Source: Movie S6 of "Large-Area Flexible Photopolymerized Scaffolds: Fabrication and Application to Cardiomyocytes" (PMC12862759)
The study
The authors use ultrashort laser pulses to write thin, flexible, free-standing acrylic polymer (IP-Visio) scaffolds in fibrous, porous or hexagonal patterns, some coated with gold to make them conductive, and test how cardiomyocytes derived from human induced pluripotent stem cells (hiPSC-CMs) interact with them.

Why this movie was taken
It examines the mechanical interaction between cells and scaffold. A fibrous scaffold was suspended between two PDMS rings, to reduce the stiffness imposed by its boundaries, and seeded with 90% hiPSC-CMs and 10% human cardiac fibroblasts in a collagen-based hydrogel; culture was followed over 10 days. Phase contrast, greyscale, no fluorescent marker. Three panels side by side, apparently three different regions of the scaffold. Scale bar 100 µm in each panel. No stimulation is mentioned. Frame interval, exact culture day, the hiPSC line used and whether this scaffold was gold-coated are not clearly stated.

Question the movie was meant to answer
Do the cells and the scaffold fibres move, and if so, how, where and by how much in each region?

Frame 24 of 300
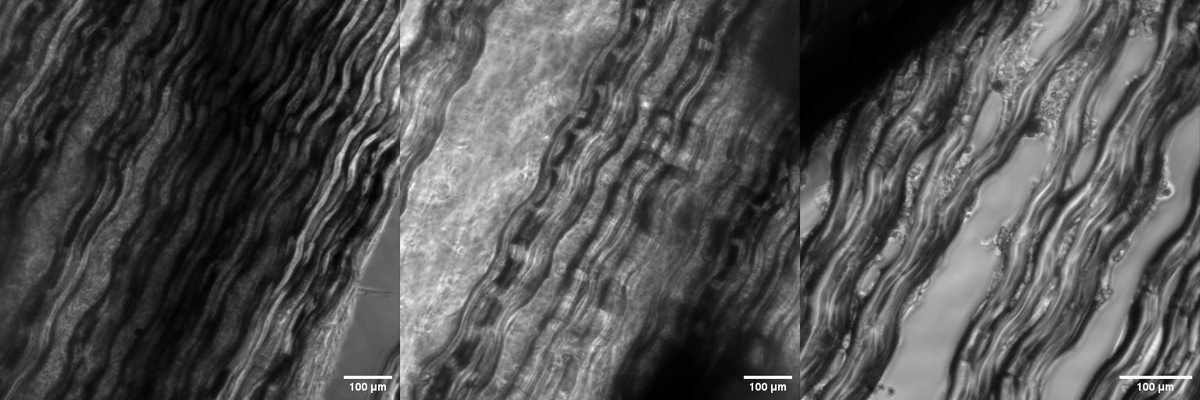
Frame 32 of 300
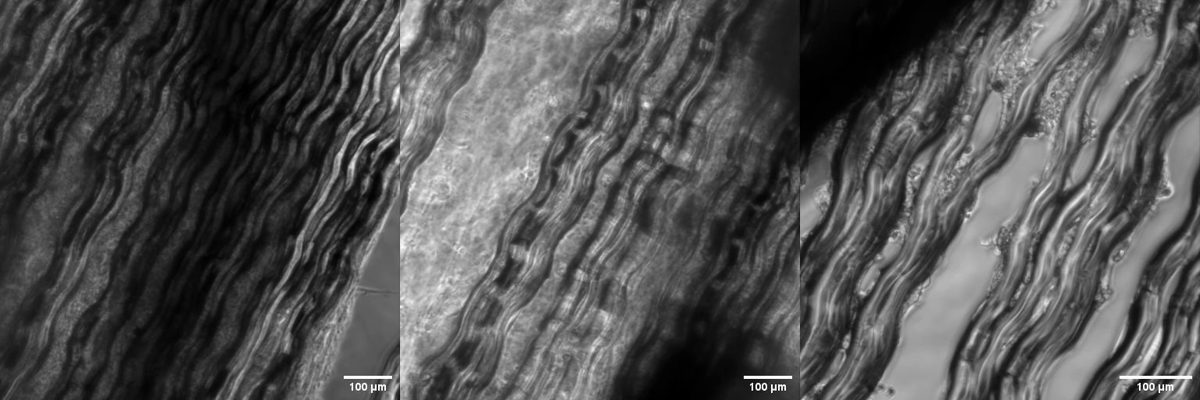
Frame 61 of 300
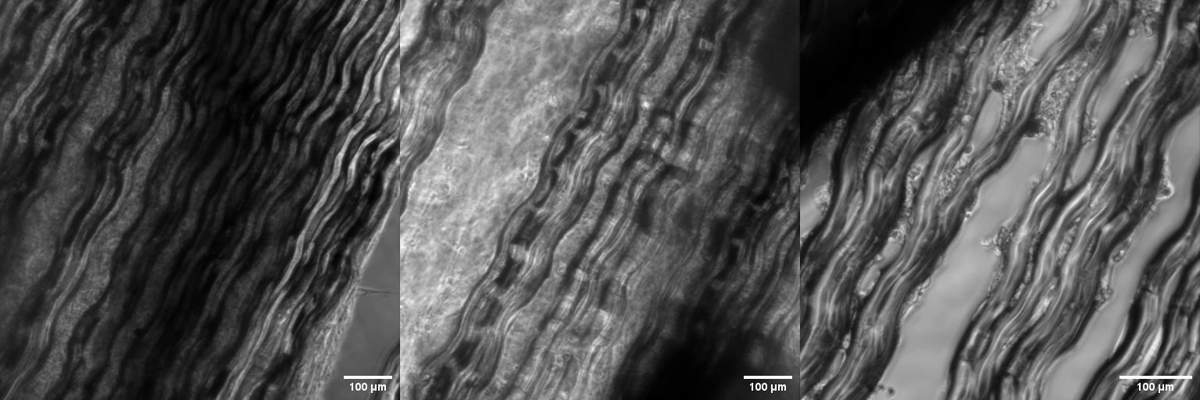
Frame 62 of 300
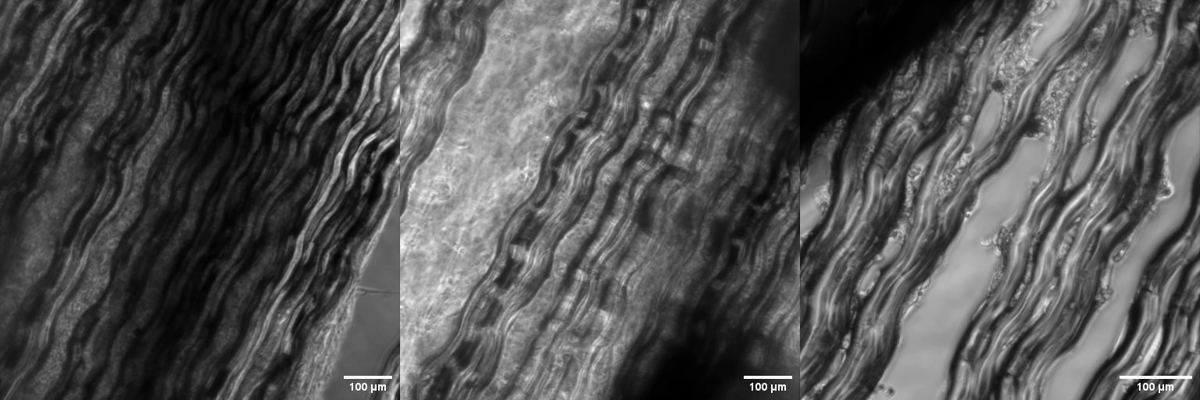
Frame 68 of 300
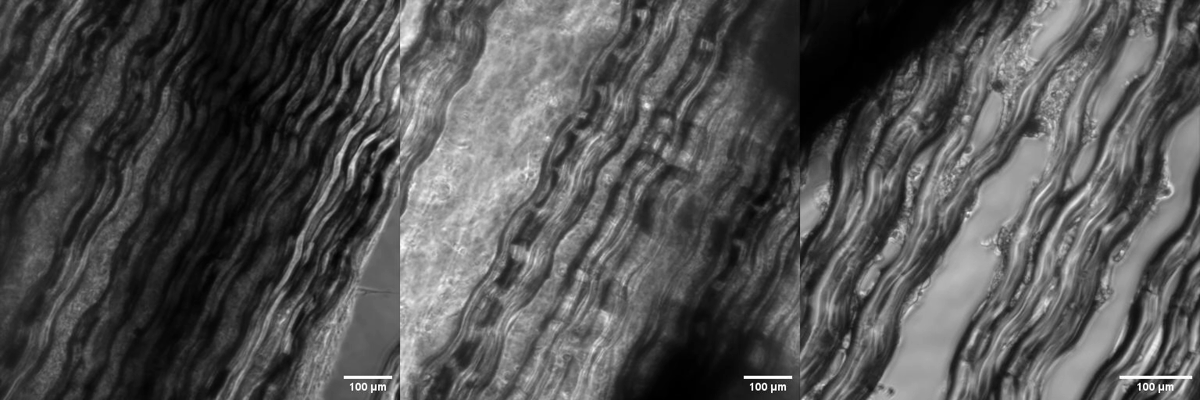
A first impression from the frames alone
Two ends of the sheet start at different rates, meet in phase and stay together: locking rather than drift. Seen in the frames (frame-by-frame notes): the end level with the dark tissue peaks near frames 23 and 78, the farther end near 35 and 84. From about 133 on (186, 239, 290) both peak within a frame or two. The delay therefore falls from about 12 to 6 to nearly 0 and then stays there. The near end goes from intervals of about 55 to 53 to 51. The far end goes from about 49 to 53 to 51. Inference: two uncoupled cell groups with fixed intervals of 55 and 49 should have crossed and become about 6 frames apart in the reverse order near 186, then about 12 near 239. They did not, so simple drift through coincidence is a poor explanation. Both ends moving to an intermediate interval suggests mutual coupling, through gap junctions or shared strain, with synchronisation possibly caught as it happens. It rests on six contractions.

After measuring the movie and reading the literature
Two beating patches drift together, cross, then hold
In one view of a lab-grown heart-cell sheet, two neighbouring patches start about 0.37 s apart, slide through coincidence, swap order and are about 0.1 s apart in the last two of six beats, which hints at coupling but is too short to prove it.

The tests that would settle coupling (minutes of recording, calcium imaging, a cut, a gap-junction blocker) cannot be run on this file. What follows is one pair of cell groups over six beats.

The middle view contains more than its strong fibre-bundle beat. Six weak contractions of the cell sheet run on a slower rhythm. With the bundle beat removed they belong to an upper group and a lower one level with the dark tissue. In the first two cycles each contracts almost at once throughout its territory. The first reader found this by eye.

Onsets change one point. The upper group starts 11.3, 5.9 and 2.3 frames after the lower one, then leads by 1.4, 3.0 and 3.2: roughly 0.37 s behind to 0.1 s ahead at an inferred 30 frames per second. So the groups cross, as drift would have them do; the surprise is that the gap stops growing. All six region pairs and three timing criteria agree on the reversal in beats 5 and 6, though the sign at beat 4 varies.

Overlap between groups blurs timing: a true gap of 6 frames reads as about 5. But a true gap of 10 reads as about 10, so the 8-11 frames predicted by steady drift at beat 6 would have been seen; 1.3-3.8 was found. Beat 5 is less decisive.

Is this coupling? A slow patch in panel 1, with no identified partner, shortens smoothly from 56.5 to 54.3 frames, so most of the lower group's shortening may be ordinary. The upper group's slowing once it leads is not explained that way, and fits mutual pulling. Against coupling: shuffled increments give P = 0.05; a smooth quadratic without any lock fits best; other rhythms in this movie jump; and up to 28% of uncoupled simulations hold if the drift is set to the whole-record mean. The upper group also returns near the same bundle phase in 3 of 3 comparisons, so the bundle may time it. An apparent wave in the last beats is largely two summed contractions.

The pair is absent from three other movies opened, two of them short. The paper plots only the central bundle of this view; Figs 2-4, the graphical abstract and the supplement show no second rhythm. Joined heart-cell pairs that synchronise and exchange leader are known (PMC7552607). What remains is a measurable new instance whose cause is untested.

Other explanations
1. Independent groups with wandering rates, about 40%. For: panel 1's main beat jumps between about 21 and 32 frames and panel 3 has one gap of about 38; wandering-rate simulations give a hold in 0.1-6.6% of runs, rising with the wander assumed. Against: panel 1's slow patch is very regular (SD 0.17 about its trend).
2. Timing by the bundle beat, about 12%. For: top returns near the same bundle offset after three beats (-2.0/-4.0, -12.9/-13.2, +7.3/+6.8 frames from the nearest bundle beat), 3 of 3 pairs. Against: the bottom group does not (-13.3/-2.6, +12.2/-10.2, +5.0/+10.0), and nearly equal top offsets precede intervals of 49.9 and 52.5. One record cannot tell near five-to-three locking from coincidence.
3. Conducted wave in beats 5-6 (a form of coupling). For: graded onset down the sheet over about 2.5 frames, against near-simultaneous onset within each group in beats 1-2. Against: summing the separate contractions predicts much of it (r = 0.87), leaving 0.5-1 frame mid-sheet, within the crosstalk error found in a check.
4. Bundle drag or crosstalk making the whole result, about 3%. Against: injections and upper-right agreement.

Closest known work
PMC7552607 (opened, passages) is nearest: chick heart-fragment pairs over 40 h go from independent through 1:n to 1:1 beating, with pacemaker exchange; it cites mutual entrainment of sinus-node cells. Same: different rates converge and the leader changes. Different: chick fragments placed in contact, many pairs, hours, electrical recording.
PMC3123623 (opened, passages): cardiomyocytes bridged by fibroblasts synchronise, lose synchrony and recover; two fibroblasts in series delay 11 ms. Different: designed chains, and delays far below about 100 ms.
PMC8178324 (opened, passages): two human stem-cell-derived clusters in contact share a beat slower than either; compares states, not the transition.
PMC517946 (opened, excerpts): two rat cells synchronise by 90 min, one pausing first.
PMC12900431 (opened, passages): phase resetting and entrainment zones of human stem-cell-derived heart spheroids.
PMC5797104, PMC8313529: abstract openings only; mechanical entrainment or communication.
Left as new: one beat-by-beat instance, if it is coupling, in a human sheet on a compliant suspended scaffold. The phenomenon itself is known.

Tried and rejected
Bundle drag as the source of the early top peaks: rejected. Frozen frames: none. My own earlier statement that the reversal shows only in onsets: wrong; midpoints and half-falls also reverse in beats 5-6. My earlier error of at most 0.77 frame covered bundle overlap only; overlap of the two groups costs more. Wave as proof of conduction: not accepted. Bottom shortening as evidence of coupling: mostly discounted. A plateau fit (residual 1.15) beats a straight line (14.13), but with three parameters for six points, and it overshoots the observed plateau; a quadratic, which has no lock, fits best (0.36). Search for a similar pair in panels 1 and 3, S3, S4 and S5: none found, with panel 2 as the positive control; S5 blocks beat together (median correlation 0.98).

